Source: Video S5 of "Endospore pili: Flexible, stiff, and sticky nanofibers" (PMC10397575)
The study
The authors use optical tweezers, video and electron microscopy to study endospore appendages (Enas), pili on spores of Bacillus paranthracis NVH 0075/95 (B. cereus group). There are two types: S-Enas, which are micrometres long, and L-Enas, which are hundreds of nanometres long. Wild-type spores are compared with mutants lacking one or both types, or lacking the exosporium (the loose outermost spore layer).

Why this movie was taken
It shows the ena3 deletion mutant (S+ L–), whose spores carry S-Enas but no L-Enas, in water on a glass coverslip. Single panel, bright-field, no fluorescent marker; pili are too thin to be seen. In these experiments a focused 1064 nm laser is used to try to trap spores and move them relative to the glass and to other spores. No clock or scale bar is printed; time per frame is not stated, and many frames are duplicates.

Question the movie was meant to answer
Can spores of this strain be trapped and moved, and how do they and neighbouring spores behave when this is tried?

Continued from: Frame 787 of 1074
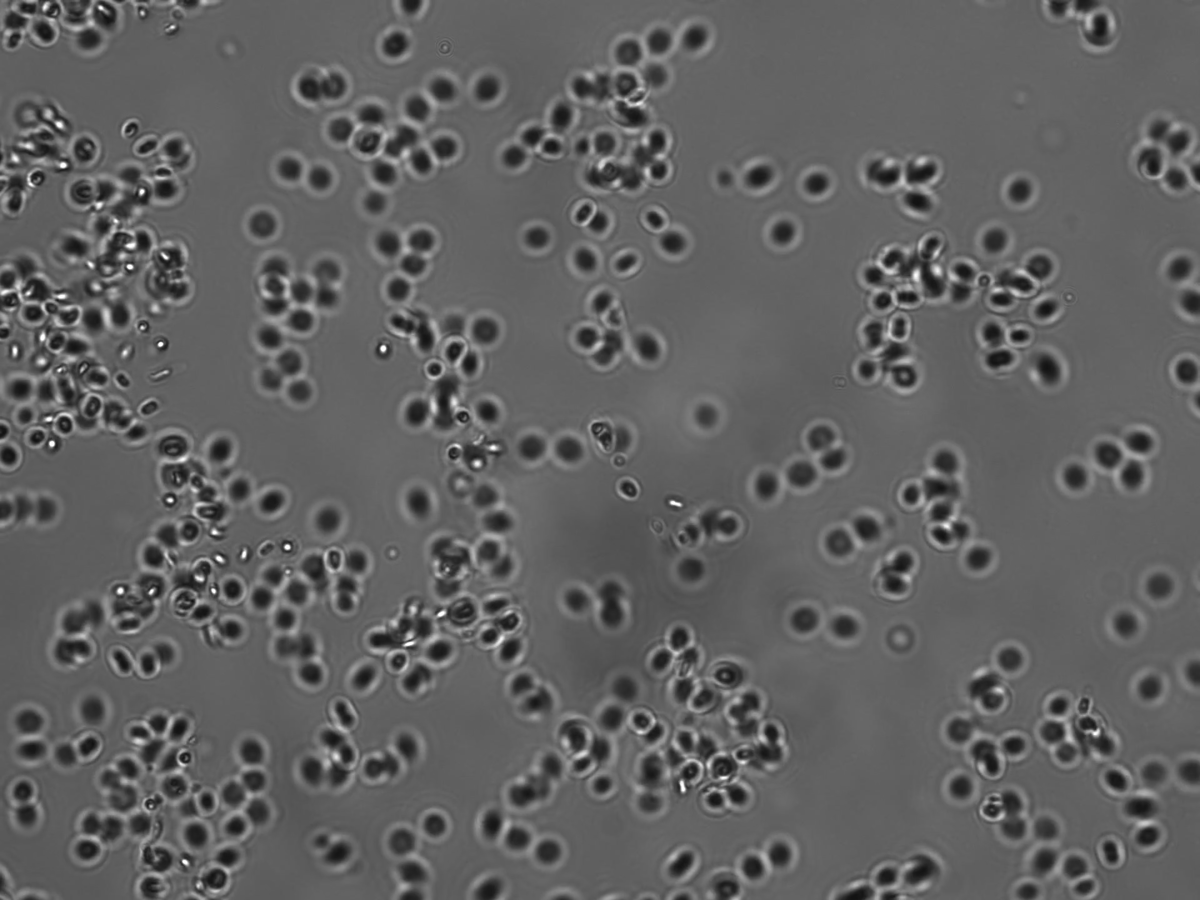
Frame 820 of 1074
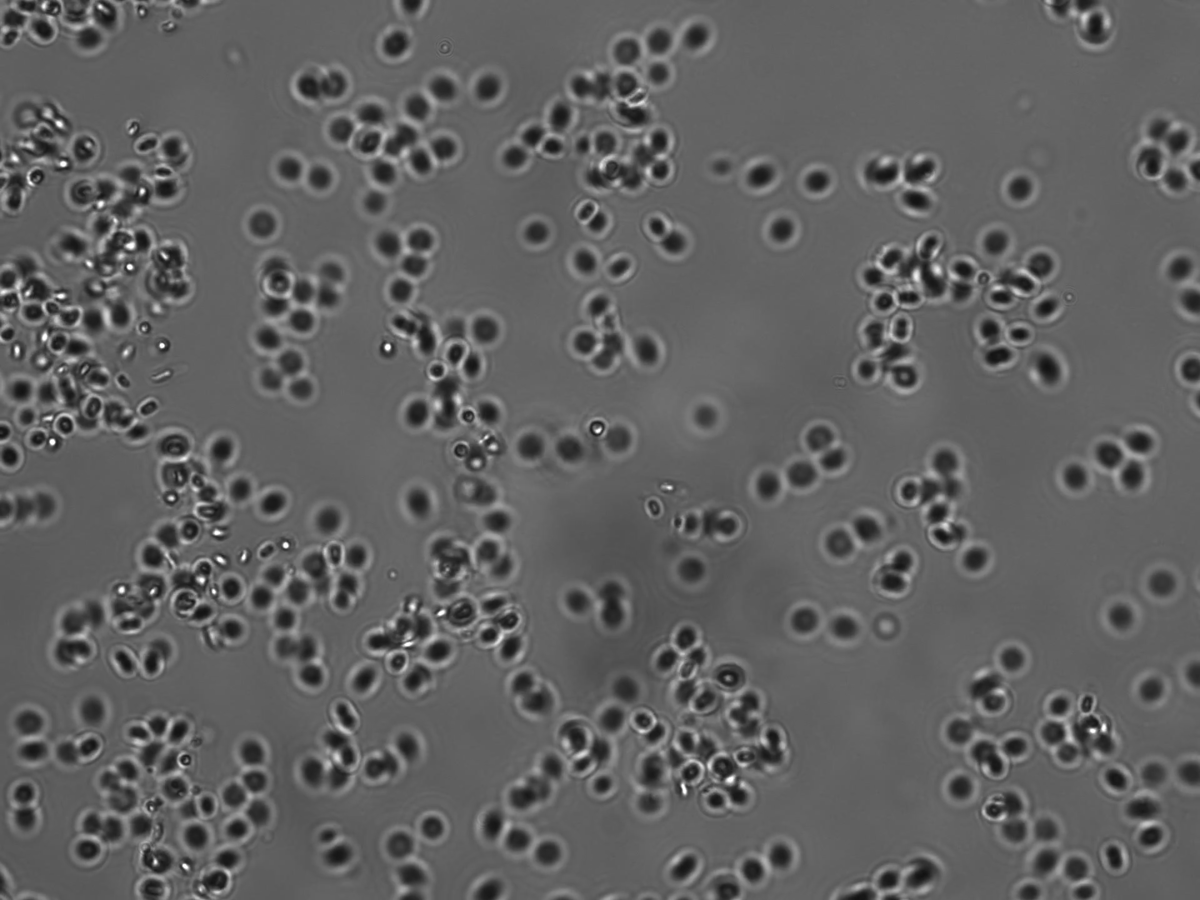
The laser now loses one of the spores it was holding but keeps another, and the partner trailing behind is drawn in. The glass barely moves, so these are the spores' own displacements. The tilted spore at the focus slips off and reappears beside the row as a blurred shadow about two spore widths away, then fades, probably pushed along the beam out of the focal plane. A ringed body remains at the focus, now with a bright centre, so most likely a spore is still held end-on. The partner next approaches, tilts almost edge-on, reaches the focus and blurs too. Holding the second spore is thus brief, probably because the seat is already taken or because axial light pressure overcomes the trap.

The partner started roughly two to three spore lengths from the focus, far for direct optical attraction, so a slack S-Ena link could have reeled it in. The small bodies farther along the line also shift slightly toward the focus, which suits a connected chain. Diffusion or laser-driven flow remains possible. The row's other spores stay put, so they are not tightly coupled to the escaping ones.

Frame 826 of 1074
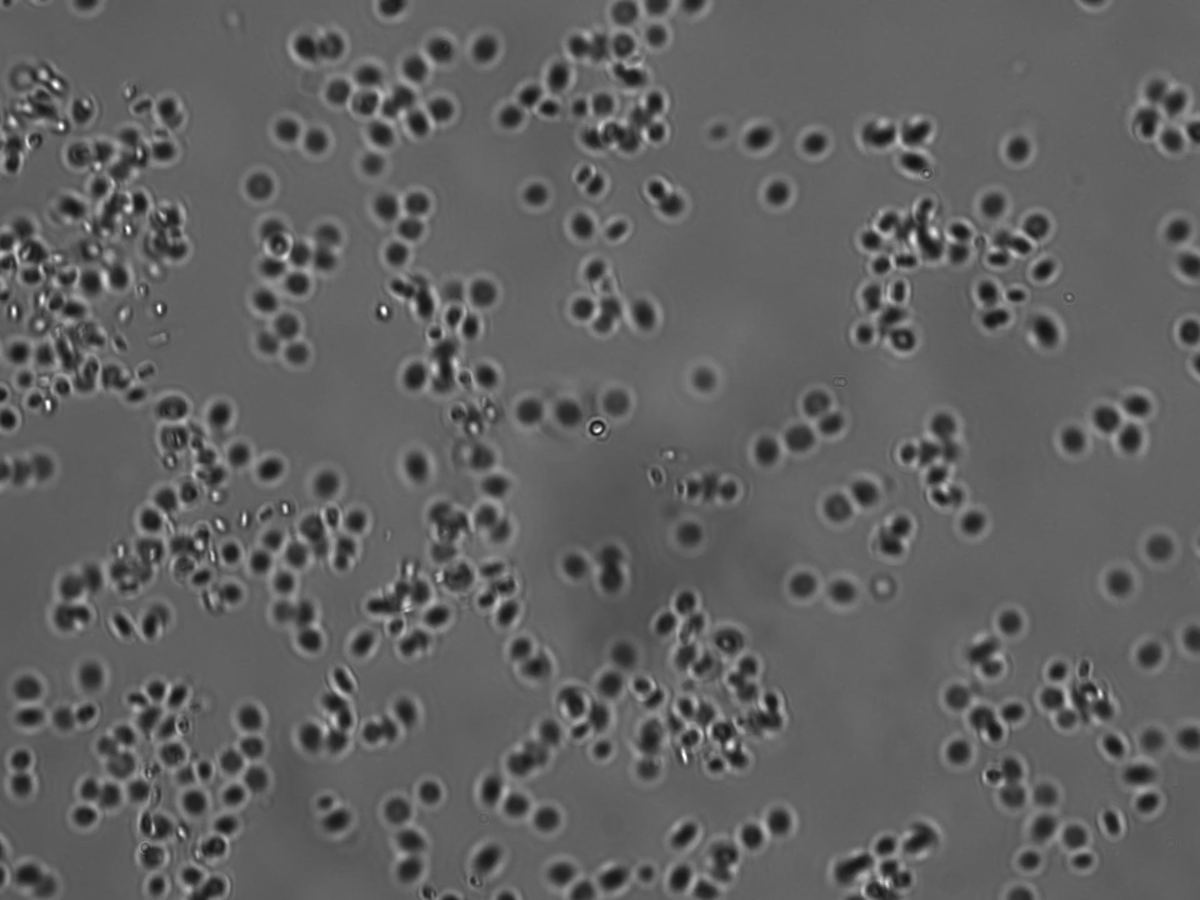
The focus still holds one spore, while the remaining row passes it by. As the glass moves on by a little under two spore diameters, the bright-centred ringed body keeps its place and shape, as a spore trapped end-on should. The remaining three members of the row leave the focus together, keeping their spacing and the gap left by the lost third member. They are therefore held firmly enough, probably by the coverslip, that passing beside the laser does not dislodge them. Neither of the two escaped spores returns sharply into view. Faint haze still seems to accompany the row, so one may be tethered just out of focus, but it could equally have drifted away.

The small bodies beyond the focus travel almost entirely with the glass, so nothing taut links them to the spore still held. This fits a link that ran through the escaped spores, without proving an S-Ena connection.

Bright rims fade on spores across the whole field together, which is a slight refocus, not a change in the spores.

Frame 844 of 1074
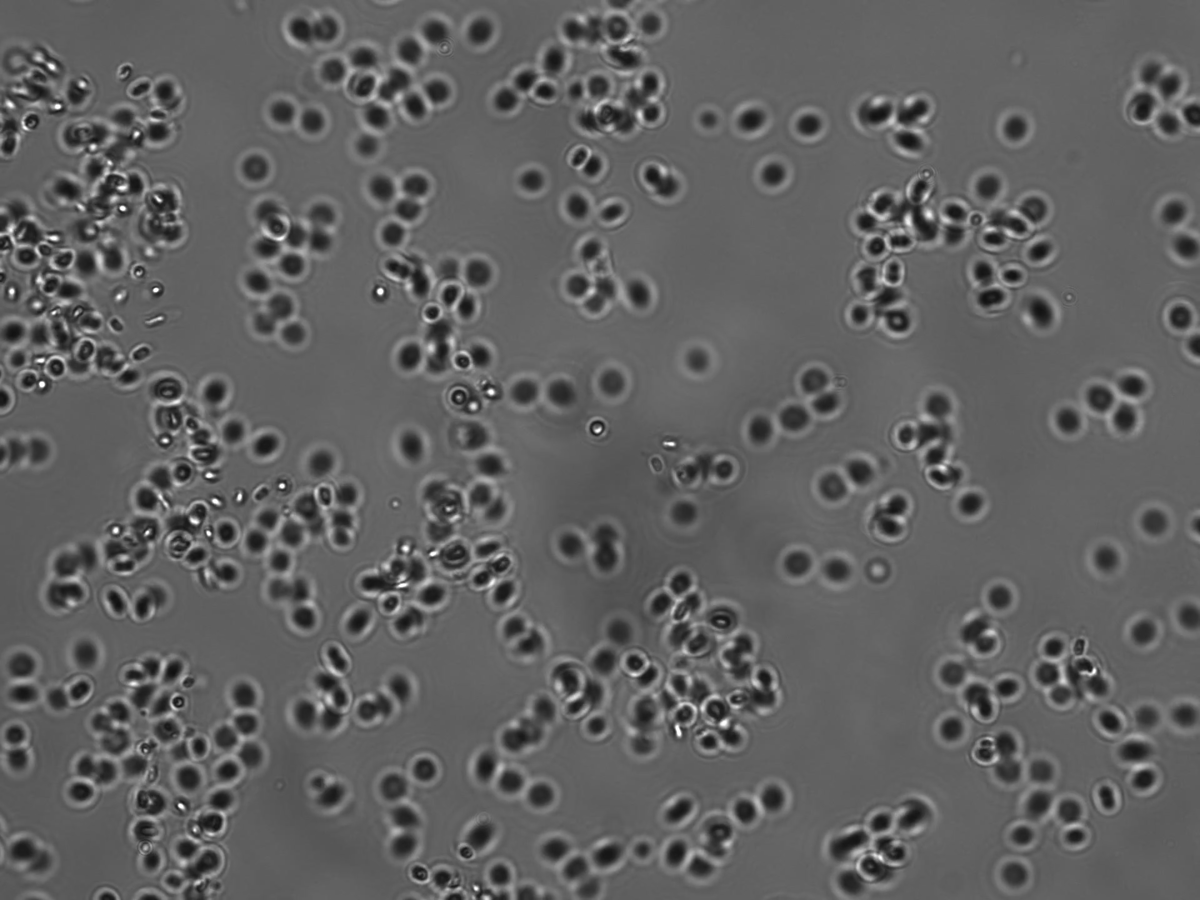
The spores are mostly at rest, and none is newly captured. After an initial step of less than one spore diameter with the glass, they keep their spacing, including the three remaining members of the row. A tiny particle among the clusters keeps drifting, by nearly a spore diameter, while its spore neighbours stay put. The particle is free in the water, so the stillness of the spores suggests attachment to the glass or to each other.

Refocusing brings rings and narrow bright profiles into view above or below blurred dark spores, showing that the clusters have several layers. Spaced lines of small bodies also lie well away from the laser, so the line near the focus need not have been stretched by it. Two bodies at its near end lag the glass by about a third of a spore diameter and do not approach the focus, as slack links might allow. S-Enas could provide these, but Brownian motion also fits. Neither escaped spore returns recognisably.

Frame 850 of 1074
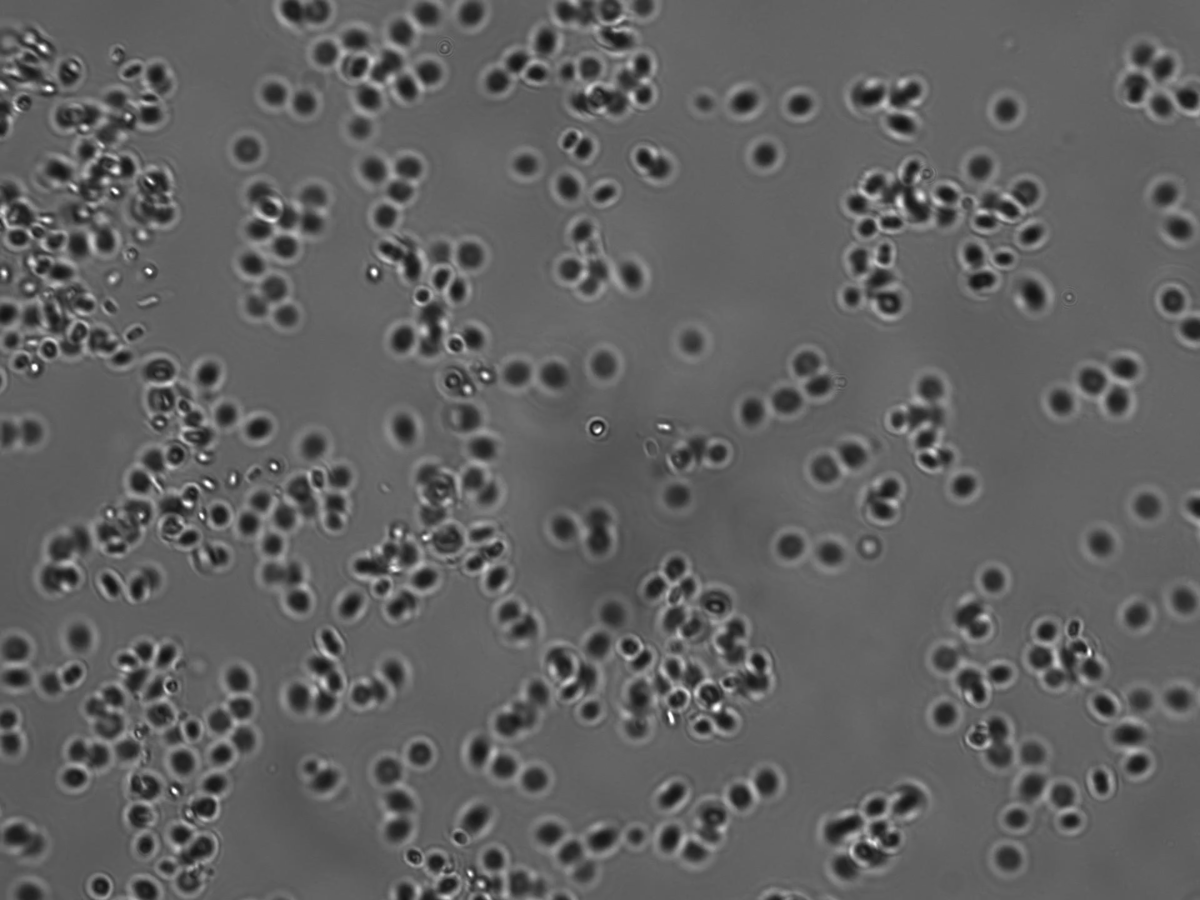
The spores on the glass are still passive and attached, and no new one is captured. The glass carries them by about one spore diameter, then all but stops, while singles, chains and layered clusters keep essentially the same arrangement. The bright-centred body at the focus does not travel with them, so the laser still holds it, most likely a spore seen end-on. The three remaining members of the row move off together from the laser, so their attachment, to the coverslip or to each other, outlasts this brief passage. S-Enas could contribute, but uniform motion cannot separate them from exosporium adhesion.

The small bodies nearest the focus now move almost fully with the glass, so their earlier lag did not grow into a sustained pull. That favours slack jitter over a taut link to the held spore. Neither escaped spore returns recognisably.

At least two tiny specks far from the laser also ignore the glass motion and are probably in the optics. The body at the focus differs from them, because its appearance has changed when spores were gained or lost. Changes in spore rims are mostly slight refocusing.

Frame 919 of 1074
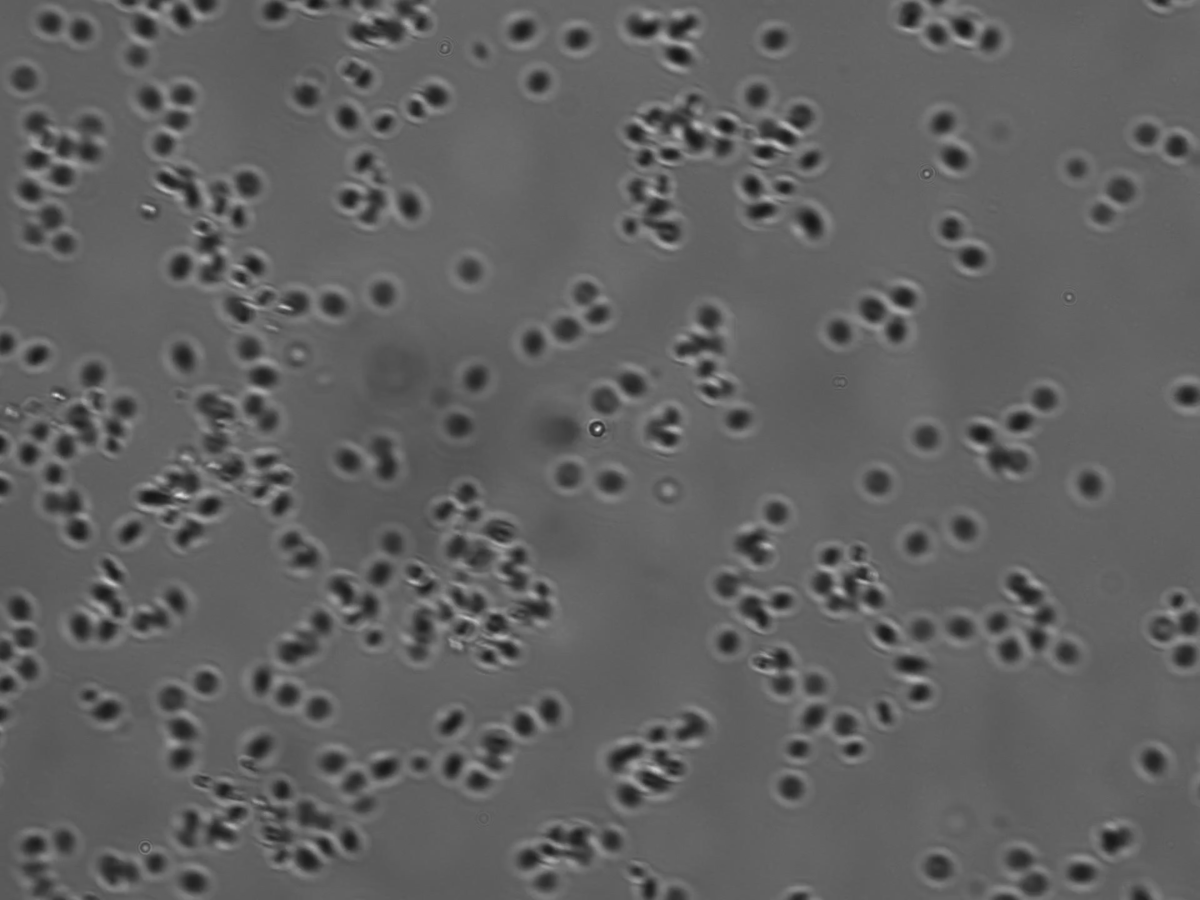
The held spore is brought into the small cluster beside the laser focus, and the cluster is stripped. At first the cluster keeps its arrangement. As slow glass travel brings it within about a spore length of the focus, its nearest members and the small bright bodies rearrange and blur, probably drawn in and pushed along the beam. Fast travel follows, and only one spore clearly remains at the cluster's old place, with its neighbour below undisturbed. A ringed body stays at the focus through all of this, and for a moment a second ringed one sits right beside it. By the end a blurred dark body is already falling behind the focus, so at least one stripped spore was dragged along briefly and then lost.

The loss of several members could reflect S-Ena tethers pulling partners along, but direct optical forces on a tight group fit as well. The surviving spores show that any links to them slipped or broke. Elsewhere, singles and clusters travel together despite the faster motion, so coverslip attachment outlasts the drag; their streaked outlines are motion blur.

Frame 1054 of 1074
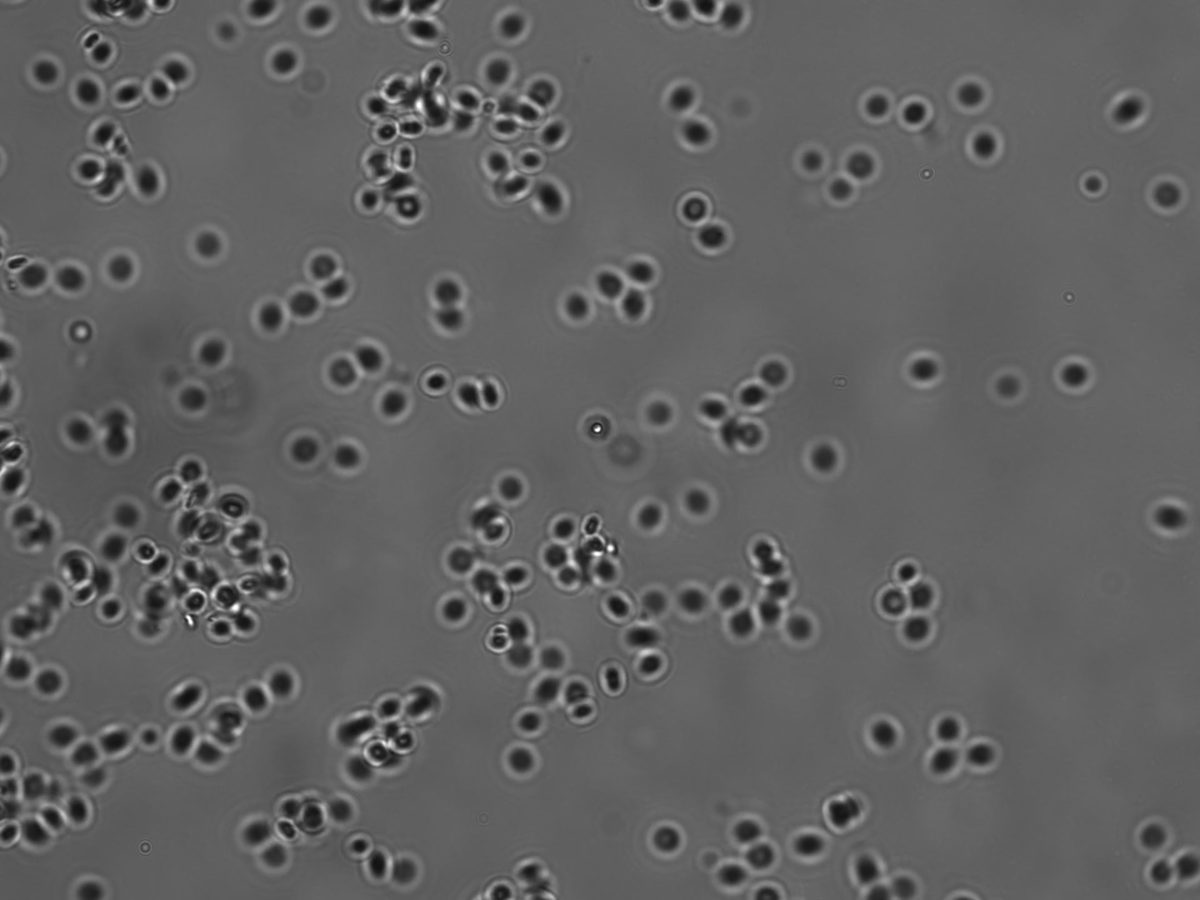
The laser now pulls a cluster into a chain that links the held spore to spores still fixed to the glass, the clearest evidence of tethering so far. Before the glass moves, tilted spores and small bodies already line up between the cluster's anchored top pair and the ringed body at the focus. As the glass carries the cluster away, the line lengthens to about eight spore diameters and swings round, like a flexible leash.

Further travel breaks the leash. The upper pair stays at its old place, and a tilted group of three lies below and apart and does not spring back, so those spores probably rest on the glass or hang on slack links. A bright, tilted spore trails the focus as the broken end. At about the same moment a single spore lying on the glass passes close to the focus and is pulled in, so some isolated spores are only weakly held. The trailing one then reaches the focus, and a blurred ring emerges on the other side and stays there, probably a spore pushed along the beam. The held body ends inside a dark halo, as if two spores were stacked in the trap.

Long S-Enas could span the gaps, since L-Enas are absent, but exosporium strands or simultaneous optical attraction remain possible. Distant groups stay anchored.

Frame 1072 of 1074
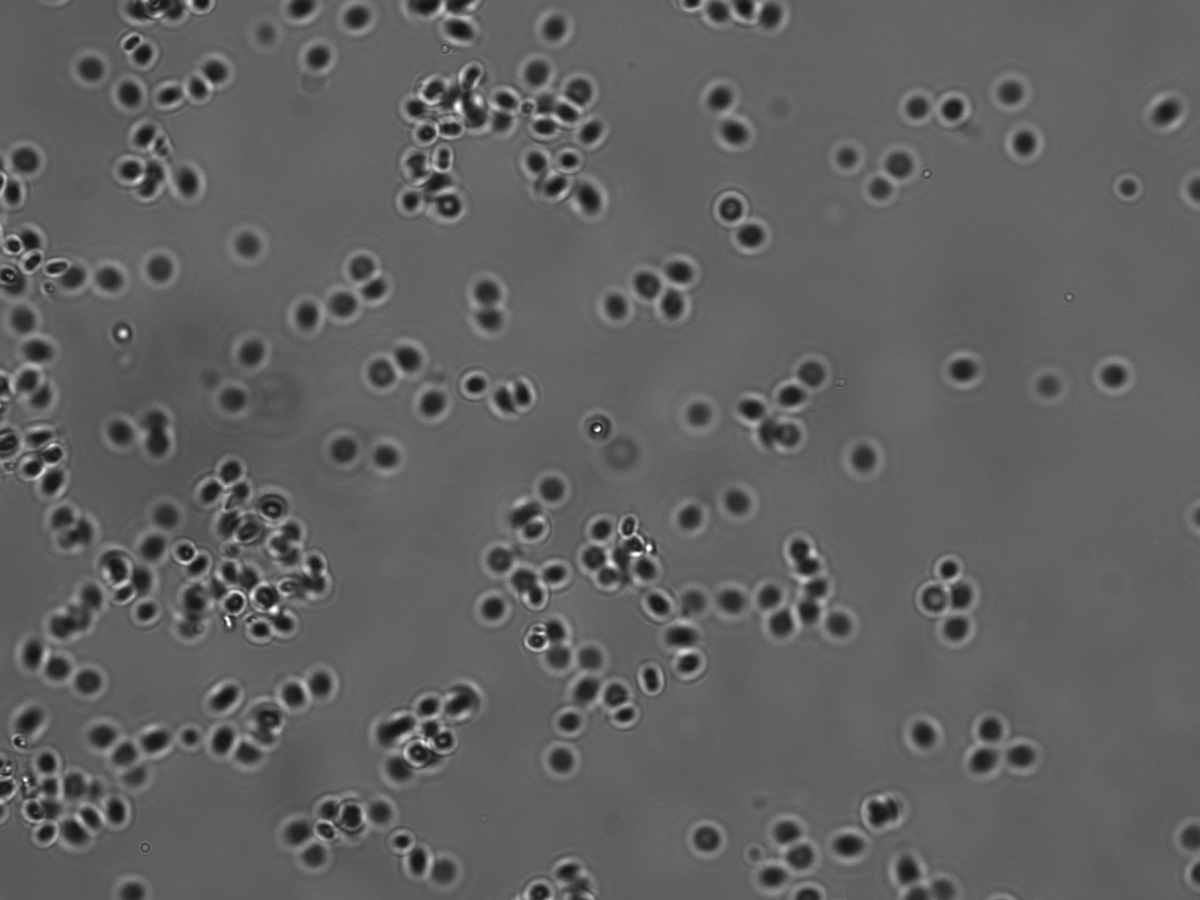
The laser retains one or two spores while the glass carries the others away. The field travels steadily by between one and two spore diameters, yet the ringed body at the focus, its dark, spore-sized halo and the blurred ring beside it stay almost exactly where they were. A glass-bound spore would have moved on. The ringed body is most likely a spore held end-on, the halo perhaps another stacked with it, and the blurred ring one more above or below the focal plane. A slack S-Ena could tether that partner, but laser forces on both would look the same.

The other spores keep their places in singles, chains and layered clusters, apart from slight tilting in one close pair, so their attachments withstand this slow travel. No further spores are pulled in, even from the nearby group that the laser had drawn out. Near the movie's end, trapping works but is selective: weakly held spores can be removed, while most remain anchored, by S-Enas, exosporium or both.

